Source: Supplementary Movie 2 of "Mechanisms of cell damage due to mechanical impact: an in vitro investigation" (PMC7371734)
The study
The authors grow human Hs27 fibroblasts in 35 mm petri dishes, subject the dishes to a brief, controlled acceleration by dropping a weight in a drop tower, and image the same dishes in an incubator before and after, to test how cells respond to impact.

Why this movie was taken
It follows one local area of a dish over the whole culture. From the text it should be area C3 of a passage 11 dish given a single 40 cm drop; the file itself carries no label for area or drop height, so this is not certain. The dish was taken out for the impact at about 35–40% confluency; the clock time is not stated. Single panel, phase contrast, 10× objective, no fluorescent marker. Orange lines are software-drawn cell contours used to measure confluency (fraction of area covered by cells). Nominally one image every 30 min; printed clock from day 0, 0:00 to day 6, 17:30. Field 1.70 × 1.27 mm; scale bar 300 µm.

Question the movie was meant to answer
Do the number, coverage or appearance of the cells in this area change over the culture, and is there any change around the time of impact?

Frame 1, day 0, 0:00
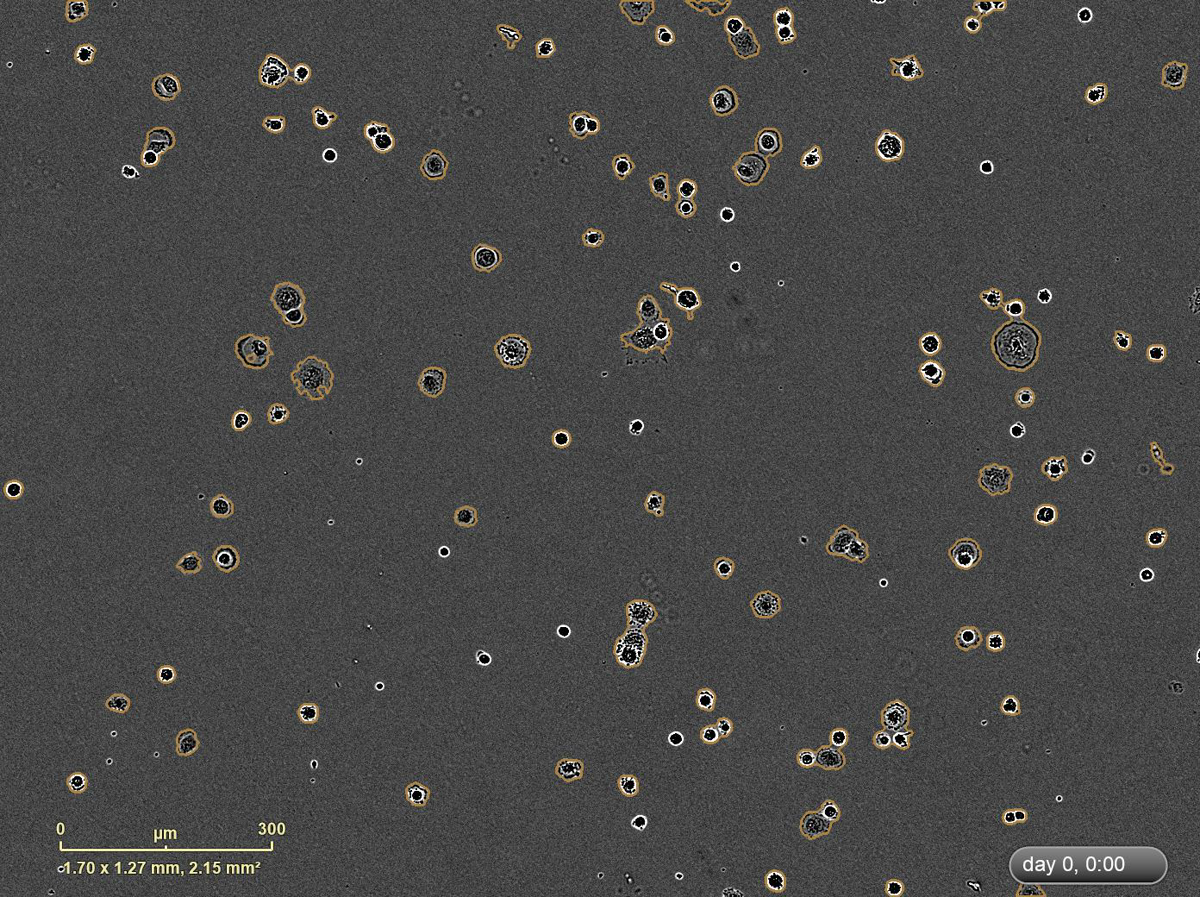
Hs27 cells are normal human foreskin fibroblasts, which must grip a surface to live and divide. In culture, such cells attach through integrins that bind matrix and serum proteins on the plastic. Actin polymerisation then pushes the cell edge outward, while focal adhesions and contractile stress fibres give the cell its elongated, polarised shape. Spread fibroblasts crawl and proliferate until crowding slows them. A brief acceleration could strain the adhesions, cytoskeleton or membrane, or detach cells. The experiment asks whether such damage alters later coverage, number or appearance, with this area's own earlier growth as the baseline.

The culture is now in early attachment, probably soon after seeding, and well below the 35–40% confluency at which the impact comes. Roughly a hundred cells lie scattered singly or in small clusters, with most of the plastic bare. Many are still compact and phase-bright because they remain thick and rounded. Others have flattened into dark, granular discs with scalloped margins, the broadest about 65 µm across, consistent with spreading in all directions before polarising. Very few have any elongated process. Small bright bodies left without contours may be unattached or dead cells, or debris; one frame cannot tell which will survive.

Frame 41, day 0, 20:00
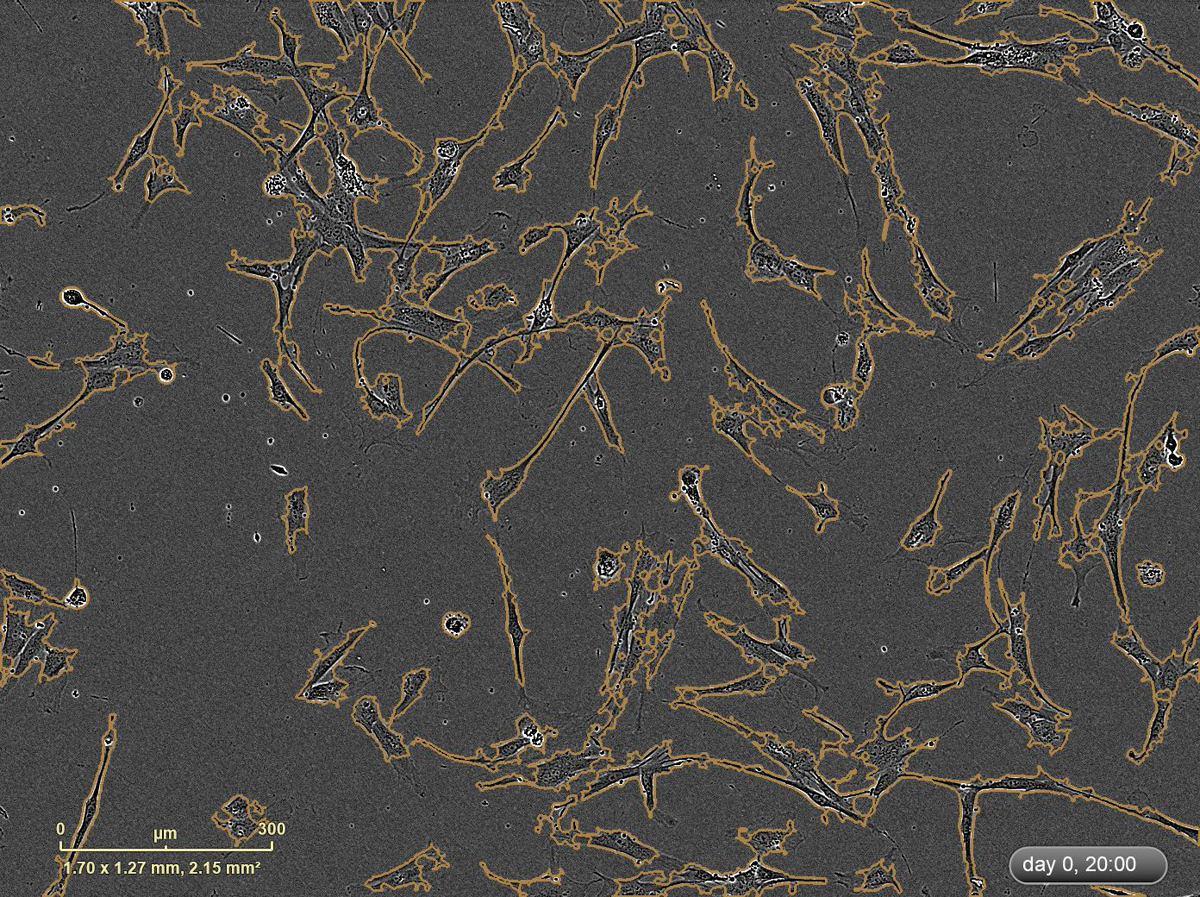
The fibroblasts have gone from attaching to crawling. The change was fastest early: by 3:30 most cells had flattened and many had grown processes, and by 6:30 spindle and branched shapes dominated. This fits isotropic actin-driven spreading giving way to polarity, probably with Rac-driven protrusion at the front and RhoA–myosin contraction pulling in the rear. Since then the cells have mainly changed neighbours and shape, and some trail thin, drawn-out tails where rear adhesions probably release slowly. Many now touch in chains and loose parallel groups, leaving large areas bare.

Coverage has risen severalfold, mostly because each cell occupies more plastic. Division may add to this: touching rounded pairs, such as one at 6:30 among spread cells, look like late mitosis or new daughters, though separate frames cannot prove it. A few rounded cells remain, some tethered by a thin process, and could be dividing or losing their grip. No sudden mass rounding or detachment appears, so this still reads as establishment.

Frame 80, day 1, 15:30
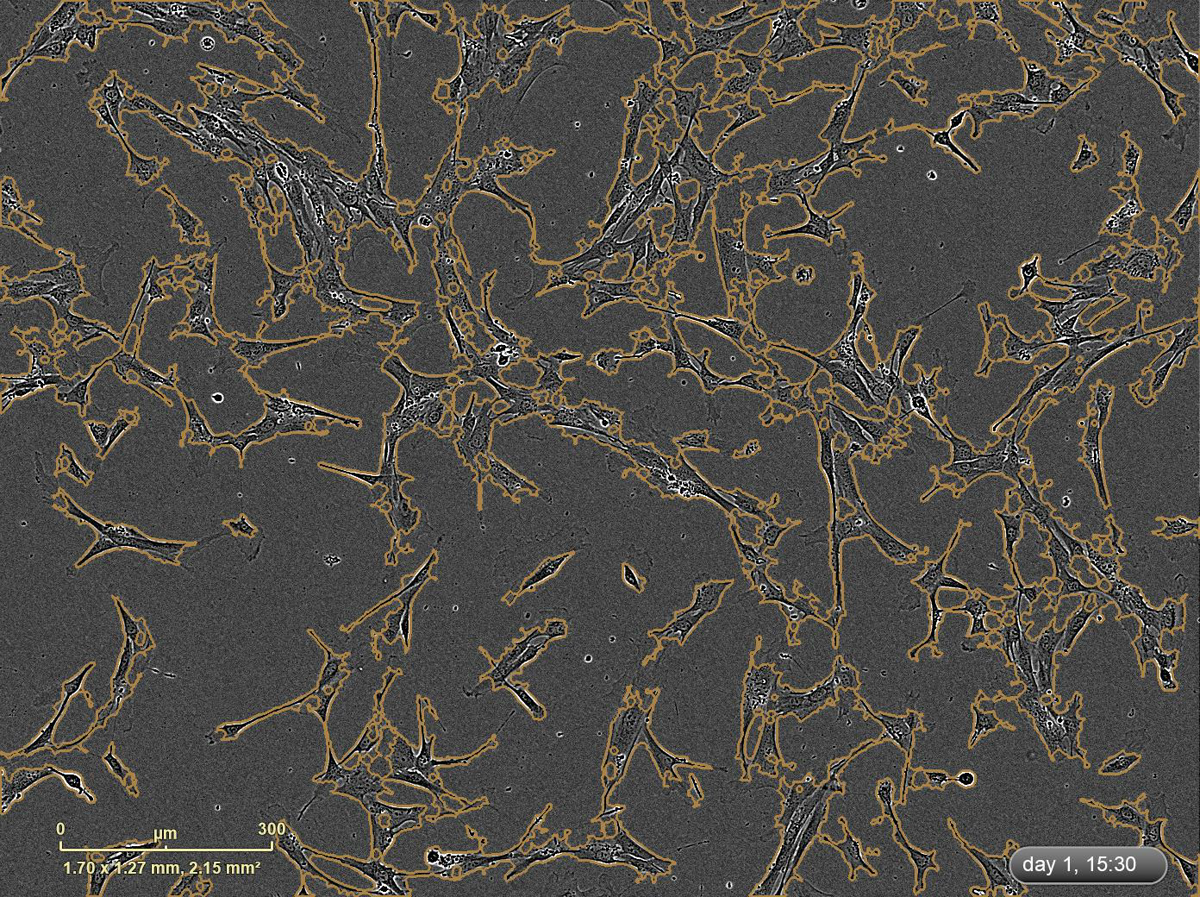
The fibroblasts have moved from establishment into population growth. Coverage changed little until about day 1, 2:30, then climbed to roughly a third by eye. Individual cells are no broader than before, so the gain now comes mainly from more cells, probably by division with some crawling in from outside. Strongly rounded, phase-bright-rimmed cells appear singly or as touching pairs, for example at 2:30 and 12:00, among cells that stay spread. This fits mitotic rounding, when adhesions are partly dismantled and cortical actomyosin stiffens, though the gaps are too long to link mothers to daughters.

The cells remain motile, rearranging within hours, yet a parallel bundle that had formed by 2:30 persists and joins a branching network. Contact guidance between elongated neighbours probably aligns them. Bare plastic remains, so crowding should not yet limit growth. Coverage is nearing the planned impact range, but no mass rounding or detachment marks an impact.

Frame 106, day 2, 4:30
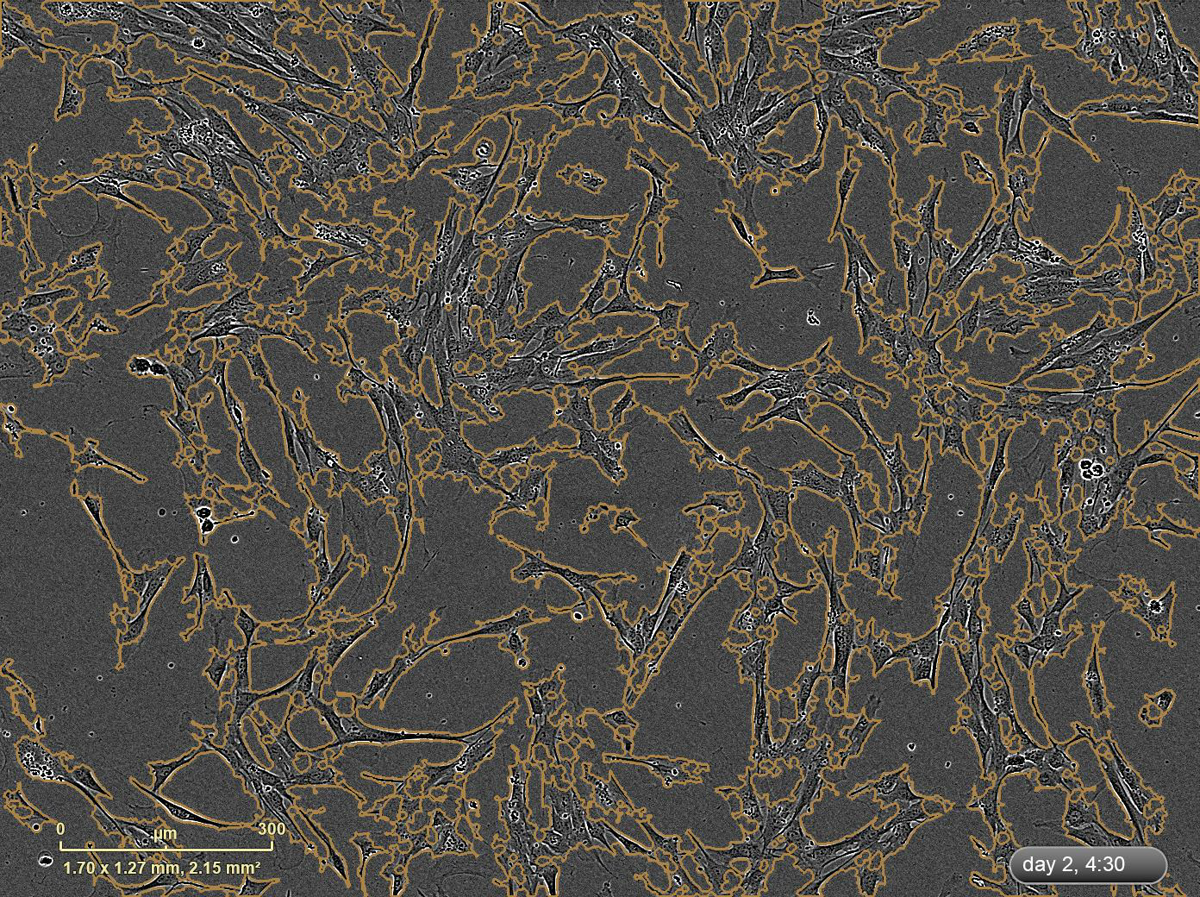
The fibroblast population is still expanding, and the sheet is filling by both cell addition and rearrangement. Coverage rises steadily to roughly 40% or a little more by eye, while individual cells keep their size and spindle or branched shape, so more cells rather than broader ones still explain most of the gain. Strongly rounded cells recur at different sites, including several around 17:30 and touching pairs at 2:30 and 4:30, consistent with unsynchronised division; a few could be dying.

Cell contacts remain provisional. The diagonal chain across the middle breaks up by about day 2, 0:00, and cells curving around a bare patch at 2:30 have regrouped by 4:30. Weak cadherin junctions and contact-triggered repolarisation probably allow this exchange, while aligned groups re-form elsewhere.

The culture has now reached the planned impact coverage. No mass rounding, retraction or loss appears, so either the drop has not happened or it left no obvious trace here.

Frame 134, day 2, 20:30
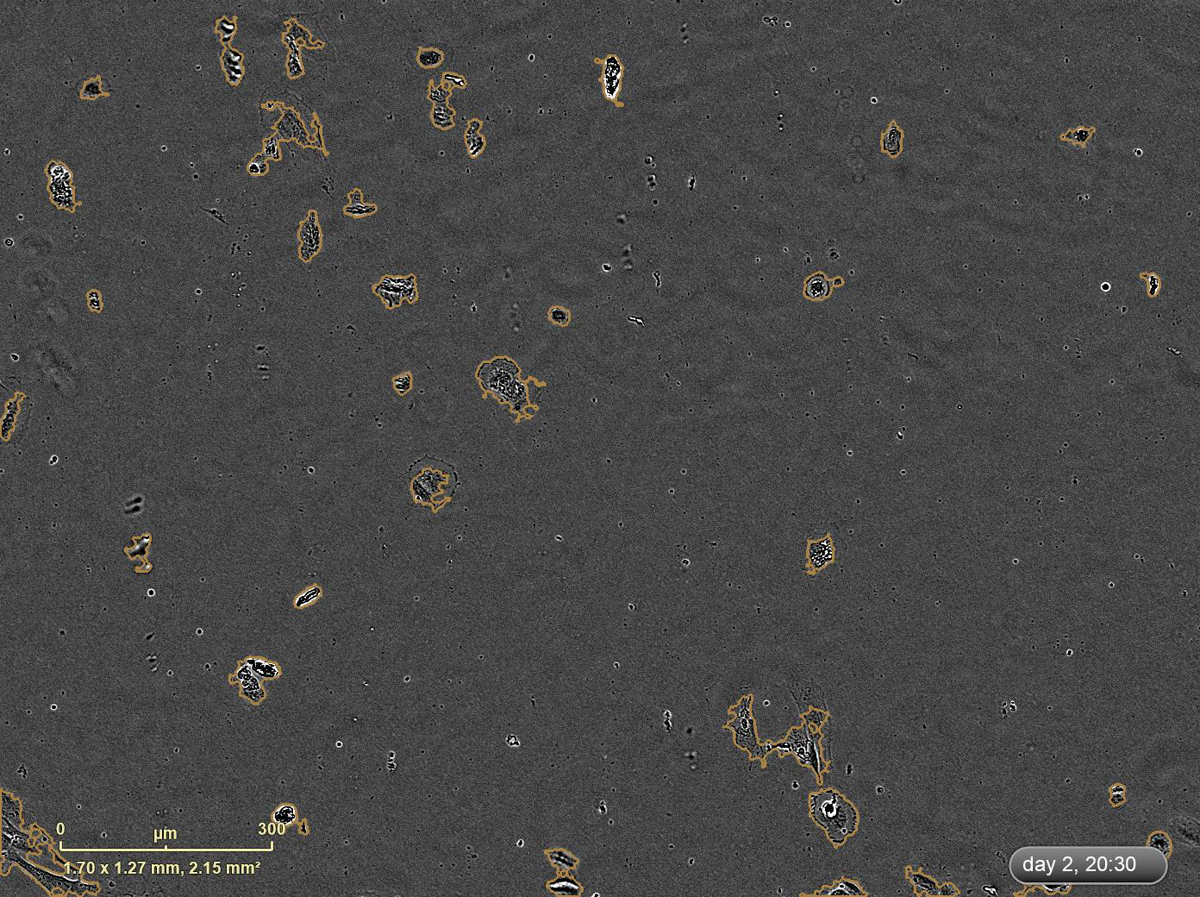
The fibroblast population has collapsed here: nearly all attached cells disappear between day 2, 19:00 and 20:30, within a break in the imaging. At 19:00 the network was intact and still filling in, covering roughly 60% of the plastic with no wave of rounding; at 20:30 about 3% is covered. Growth arrest or ordinary migration cannot explain that.

The dish was moved in the break: fixed marks on the plastic reappear turned by about 5° and shifted by no more than about 100 µm, so this is the same patch and the cells really left it. Removal for the drop fits, probably with adhesions torn by fluid shear or collapsing cavitation bubbles, and some membranes possibly ruptured. The study's high-speed films show bubble-like clouds near the base of a struck dish, but no cells. The impact itself is not seen, and rough handling could contribute, although a 130 µm shift of the field at 18:00 and a break from 12:30 to 14:00 passed without loss.

Most remaining cells are compact and phase-bright; striped outlines suggest some are loose and moving. A few granular discs with thin margins may be survivors or resettled cells starting to respread, while a spread patch persists at the lower-left edge.

The drop had therefore probably not happened by day 2, 4:30, although coverage already matched the stated range.

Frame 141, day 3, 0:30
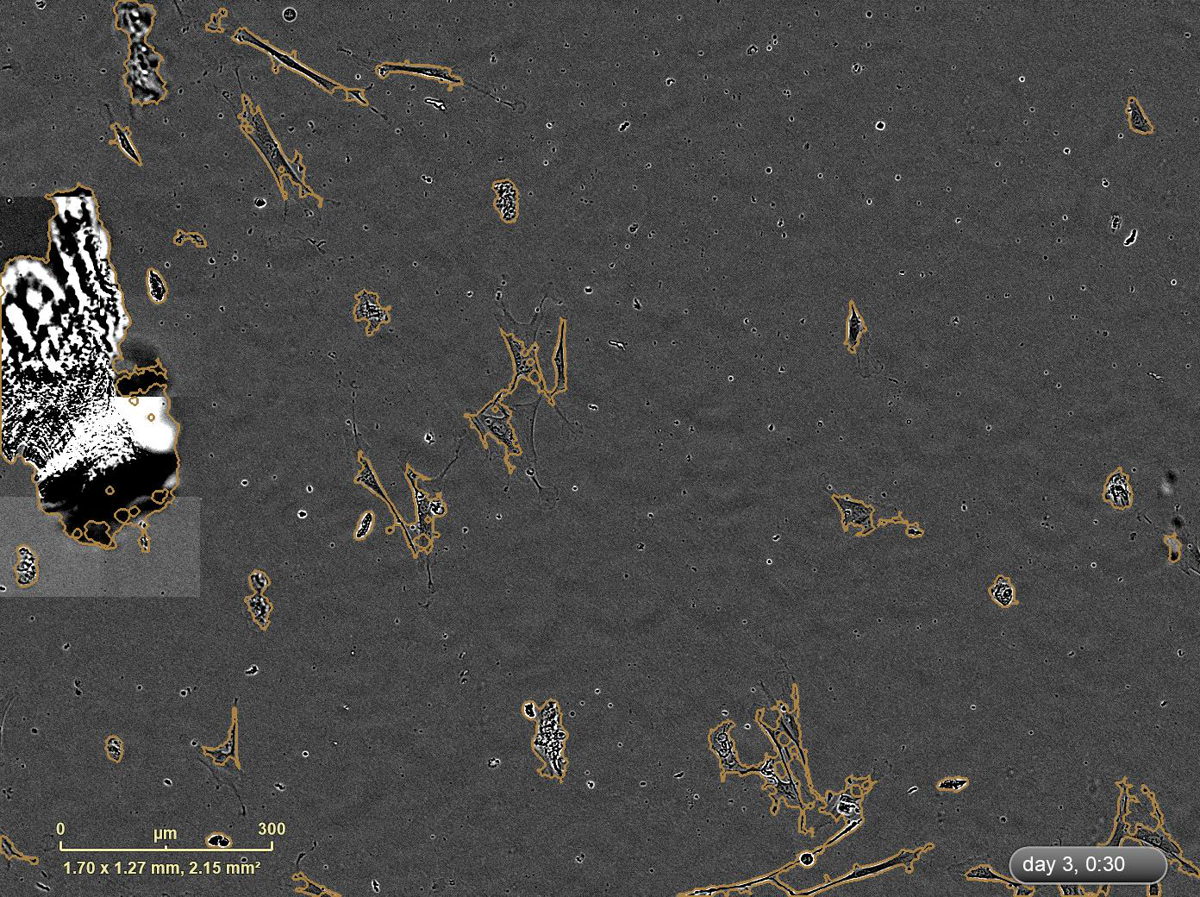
The surviving fibroblasts are gripping the plastic again and rebuilding their polarised shape. The granular discs near the centre extend lobes and fine processes by 21:30, and by 22:30–23:30 angular or spindle cells with thin tails stand in their place. Cells toward the top and lower edge elongate similarly. This supports the earlier suggestion that the discs were live cells respreading. Their pace resembles the first attachment, so these survivors probably kept working integrins and actin–myosin machinery, with intact membranes.

Recovery is uneven. One scalloped cell left of centre stays put but compact, while many striped clumps change place or vanish between frames, as loose cells or aggregates would. Nearly all the plastic remains bare, and no clear division adds cells, so recovery is mainly in shape, not number.

The huge, sharply contoured object at the left appears only at 0:30; it may be a floating detached sheet, clump or debris, and falsely inflates measured coverage.

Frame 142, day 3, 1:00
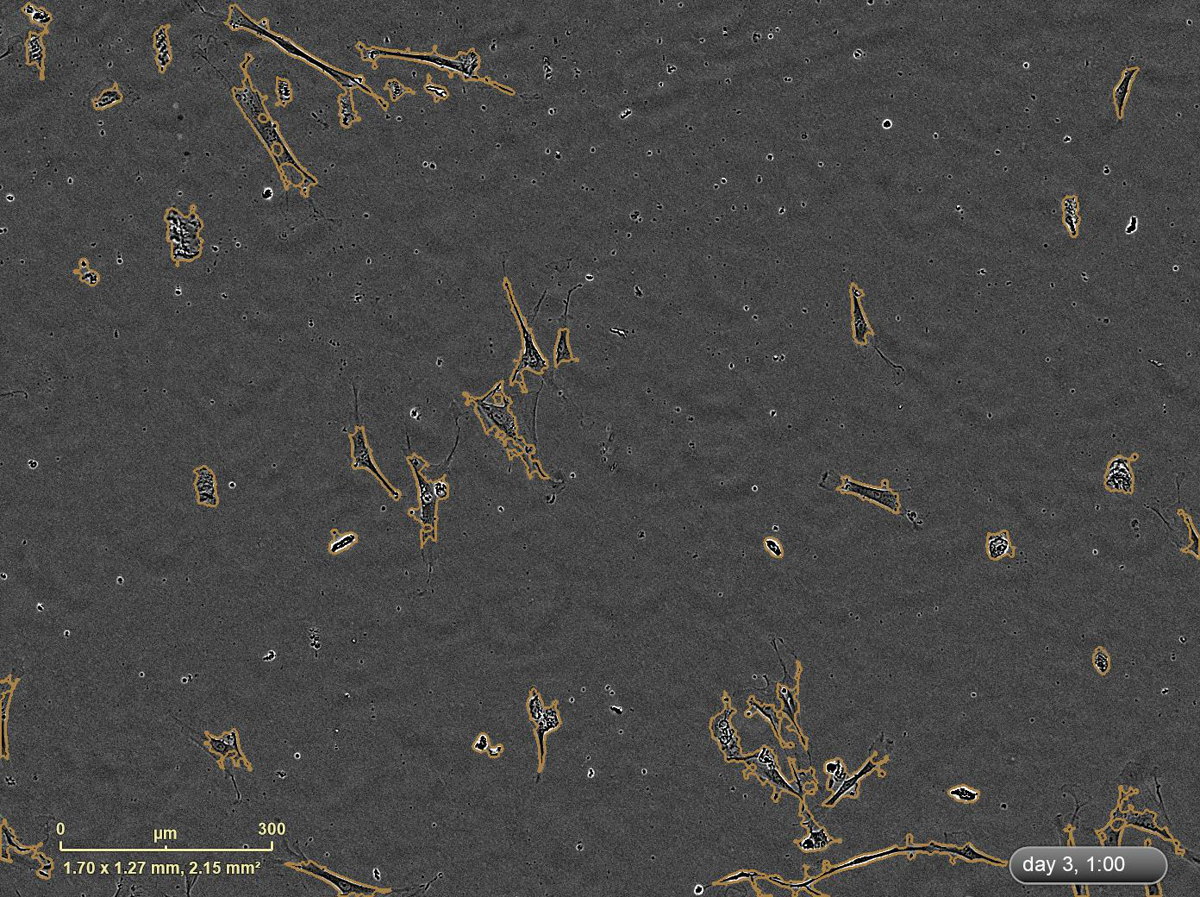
The attached survivors are repolarising and starting to crawl, while the loose material around them continues to drift. Just left of centre, one cell draws in much of its lower tail and its body shifts upward, away from a neighbour that stays put, which fits release of rear adhesions followed by actomyosin contraction. At centre, one of a pair lengthens into a tapered process while the other shortens. Right of centre, an angular cell has become a compact spindle. Such rapid shape changes need working adhesions and contractility, supporting the view that these cells are functional.

The huge object vanishes within one frame and leaves bare plastic, so it was passing or floating, not regrown sheet, and coverage falls without cell loss there. Striped clumps again change place. The compact scalloped cell left of centre, probably the one I described as staying put, is also gone, so its grip was weak at best. No clear division appears, so regrowth has not visibly begun.

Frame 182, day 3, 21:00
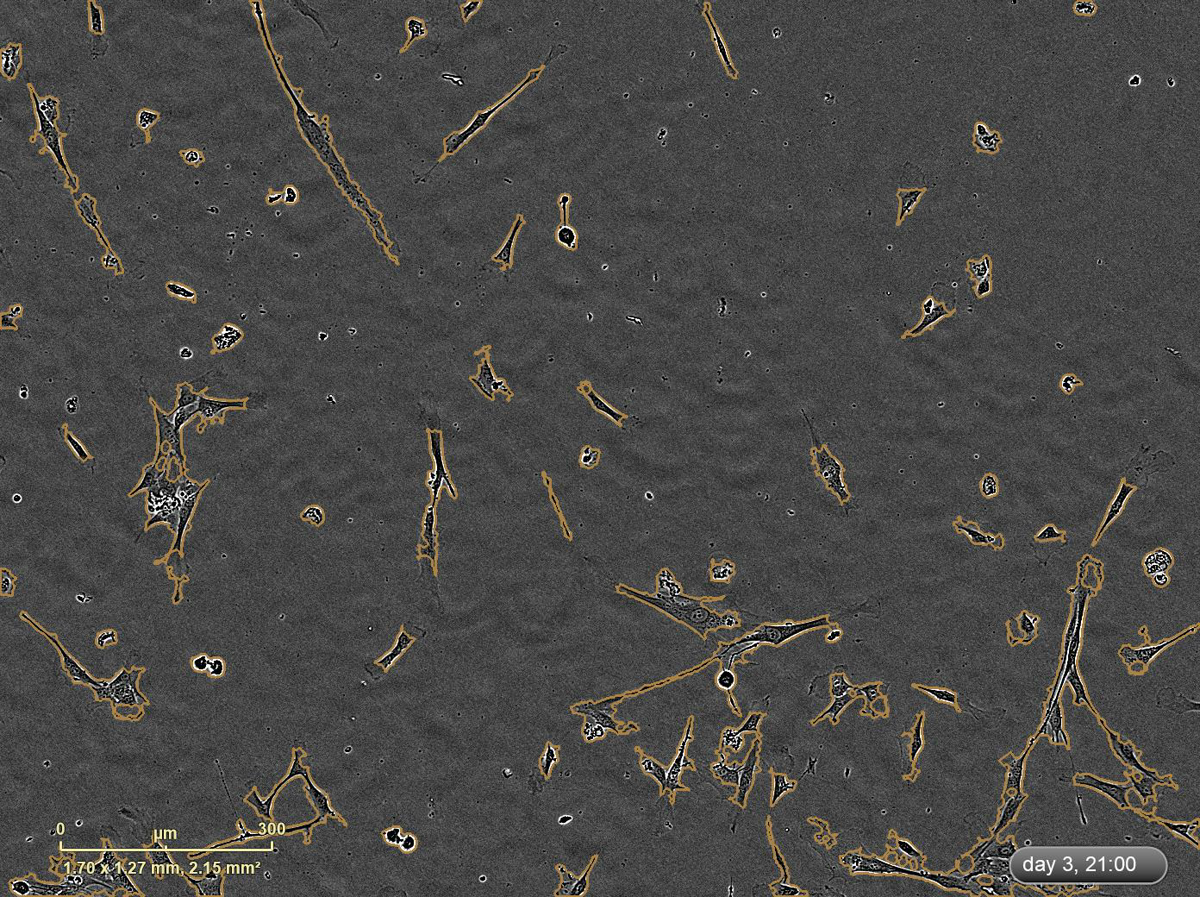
The fibroblast population has begun to recover in number as well as shape. By 4:30 the survivors near the centre have stretched into spindles, some well over 200 µm long, probably because sparse plastic lets protrusion and contractile pulling extend them with few neighbours in the way. They then migrate and repolarise, so the central group disperses.

Attached cells become roughly twice as numerous by eye, most densely toward the lower edge and lower right, where branching chains re-form. Compact rounded pairs and tethered round cells at 21:00 fit mitosis, although some could be dying. Crawling in from the surviving patches outside and late reattachment probably contribute too, and the intervals cannot separate these sources.

Near the left side, spread cells now surround a bright clump, as if an aggregate had settled and cells were spreading from it, or had gathered beneath it. A large floating mass passes repeatedly, at 5:30, 7:30 and 13:00, each time leaving the attached cells in place, so it adds no lasting coverage. Coverage is still under a tenth of the area, far below the pre-loss level.

